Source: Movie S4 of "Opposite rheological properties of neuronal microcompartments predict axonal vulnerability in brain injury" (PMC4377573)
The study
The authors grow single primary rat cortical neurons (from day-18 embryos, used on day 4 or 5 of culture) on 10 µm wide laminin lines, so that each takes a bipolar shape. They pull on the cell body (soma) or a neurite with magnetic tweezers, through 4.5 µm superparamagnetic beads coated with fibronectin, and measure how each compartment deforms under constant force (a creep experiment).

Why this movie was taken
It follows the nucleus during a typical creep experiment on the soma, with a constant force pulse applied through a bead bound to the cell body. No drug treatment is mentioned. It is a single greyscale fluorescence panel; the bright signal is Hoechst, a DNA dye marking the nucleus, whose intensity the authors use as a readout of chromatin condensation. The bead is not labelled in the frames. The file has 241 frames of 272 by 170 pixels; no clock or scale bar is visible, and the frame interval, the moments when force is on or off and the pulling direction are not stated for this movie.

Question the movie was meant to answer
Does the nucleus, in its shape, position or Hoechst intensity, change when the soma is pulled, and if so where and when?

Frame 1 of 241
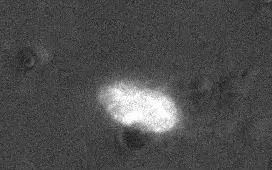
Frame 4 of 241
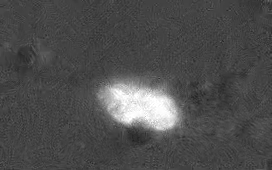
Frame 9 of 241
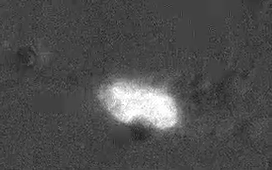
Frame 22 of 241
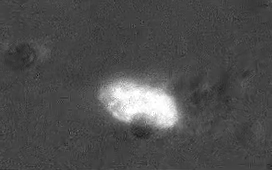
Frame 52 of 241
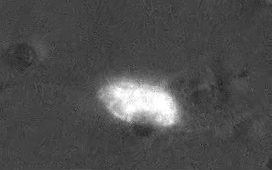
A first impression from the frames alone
Share of bead motion passed to the nucleus may rise during the pull and fall during recovery. Seen and estimated in the earlier notes: in the first step the nucleus moves about 0.2 µm while the bead moves about 0.7 µm. In later creep (frames 22-52) it moves about 0.25 µm for about a tenth of a bead diameter, and in the recoil (frames 100-103) about 0.4 µm for about a sixth of a diameter. The nucleus therefore takes under a third of the first step but roughly half of late creep and of the first recoil, then a smaller share again in the slow tail. A simple fixed elastic link would give a constant ratio. Inference: the cytoplasm between bead and envelope is squeezed until it bears load, the cytoskeletal link stiffens with strain, or the bead comes into closer contact with the nucleus. Errors of about 0.1 µm and partial hiding of the bead weaken the ratios.

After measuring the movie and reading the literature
The nucleus follows the pushed bead unevenly
In one nerve cell pushed by a magnetic bead, the nucleus followed about a third of the bead's first movement and about half of its last movement before release, but whether that share falls again afterwards, and why it changes, cannot be told from this one recording.

What could not be tested comes first. There is one nucleus-labelled cell and one pulse, and no perturbation. The only comparable movie, S1, shows a straight line of slope about 0.36 through loading instead of a rise, though that cell is stretched and its nucleus is unlabelled.

In Movie S4 the bead is pushed onto the nucleus. It moves 2.6 µm between frames 3 and 98, then recoils. Fig. 4C shows the same pulse.

The rise during the push is real in this cell (1 of 1). Three measures, the far nuclear margin, that margin with brightness left free, and internal chromatin texture, give a share of 0.30-0.36 in the first step, 0.11-0.19 in early creep, 0.34-0.38 by frame 54 and 0.49-0.68 by frame 98, then 0.41-0.53 in the first recoil. As a control I moved a synthetic bead over a still nucleus and over one following at a constant 0.35. The three measures returned about zero and 0.24-0.38, so bead shadow and bead-fit bias do not produce a rise of this size.

The fall during recovery is not confirmed. The plain margin falls to 0.17, the free-brightness margin stays at 0.34-0.36 and texture at 0.39-0.45. Slow drift makes the tail unreadable.

The same control removed two arguments I had made. The near lobe's opposite course is largely bead shadow, and nuclear shrinkage was already explained that way. I also withdraw the claim that position rather than speed sets the share, since the same bead range gives different shares in loading and return.

What remains is that the bead-nucleus separation grows to 1.88 µm and returns only to 0.84 µm, a quantity drift cannot affect. Soon after release it recoils 38 % of its loading step, while nuclear texture recoils 66 %. A connection that yields early and partly irreversibly fits this best (inference, about 50 %). A stiffening connection or closer contact remains possible (about 25 %). The cause, and the place where yielding occurs, are untested.

The paper plots bead displacement and Hoechst intensity, and reports soma stiffening with stress. I found no nuclear share. The nearest paper opened, PMC5784156, already shows load passing from cytoplasm to nucleus during AFM compression of cancer cells.

Verdict: a modest rise in one cell, a new case of a known kind. Repeating it in several labelled somas, with a fixed fiducial and LINC disruption, would decide.

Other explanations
1. Strain-stiffening link, or closer contact as the bead rides onto the nucleus (first reader), about 25 %. For: smaller recoil than loading step in bead-nucleus separation; the paper reports soma stress-stiffening with force in stretch and compression. Against: in this pulse the force is nominally constant, and a purely elastic stiffening spring should not keep 0.84 µm after release.
2. Cytoplasm squeezed until it bears load (first reader), about 10 %. Against: nuclear texture already moves 1.2 px by frames 5-6 for 5.2 px of bead motion, so there is no complete slack. For: the share does rise later. Not separable from 1 without a cytoplasm label.
3. Measurement bias, about 10 %. For: far-edge spread, linear S1, bead-position bias of 10-18 % locally. Against: synthetic constant share is recovered almost constant by three measures. Focus change and true nuclear rotation were not simulated.
4. Stage drift, under 5 % for the loading rise: removing it leaves or raises the rise. It can explain any apparent late trend.
The left object, perhaps a second bead, moves about 4-5 px with the force and was not used as a vertical reference.

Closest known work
Nearest opened: PMC5784156 (passages). AFM compression of ovarian cancer cells with side-view imaging; a stiffening transition coincides with the change from cytoplasmic to nuclear deformation. Same: load reaches the nucleus more as displacement grows. Different: cancer cell, vertical driven indentation, deformation rather than nuclear translation. Left as new: a changing nuclear share within one constant-force pulse in a neuron, n = 1, and the unrecovered bead-nucleus separation.
PMC4377573 (source, opened): same cell and pulse; bead curve, Hoechst intensity, soma stress-stiffening; no share found.
PMC3285695 (passages): integrin-specific stiffening under AFM; no nuclear motion in the passages read.
PMC12308074 (not opened, abstract): nucleus-cytoplasm strain partition set by LINC coupling in stretched epithelium.
PMC13640706 (not opened, abstract): lamin strain stiffening of isolated nuclei.

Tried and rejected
Withdrawn after a further control: 'near lobe shows the opposite course' and 'near lobe moves at once, so no slack' (the lobe measure is distorted by the bead's shadow). 'Position matters more than speed' is also withdrawn: over the same bead range (about 8-10 px) the texture share is about 0-0.2 in loading and 0.37-0.49 in return.
Nuclear area and minor-axis shrinkage: shadow. Outline centroid: shadow bias about 1.2 px. Outline rotation of about 4 degrees: not controlled for shadow; texture also gives 3.5-4.3 degrees by frames 93-98 but this was not tested synthetically. Single-start free-brightness fit: replaced by the multi-start repeat. A loop between loading and return in texture position: largely removed by drift correction. Late tail: unreadable. Left object as reference: moves with force. First synthetic control run failed in the script. No duplicate frames; 30-frame peaks in frame difference fit codec key frames, and release is not on one.

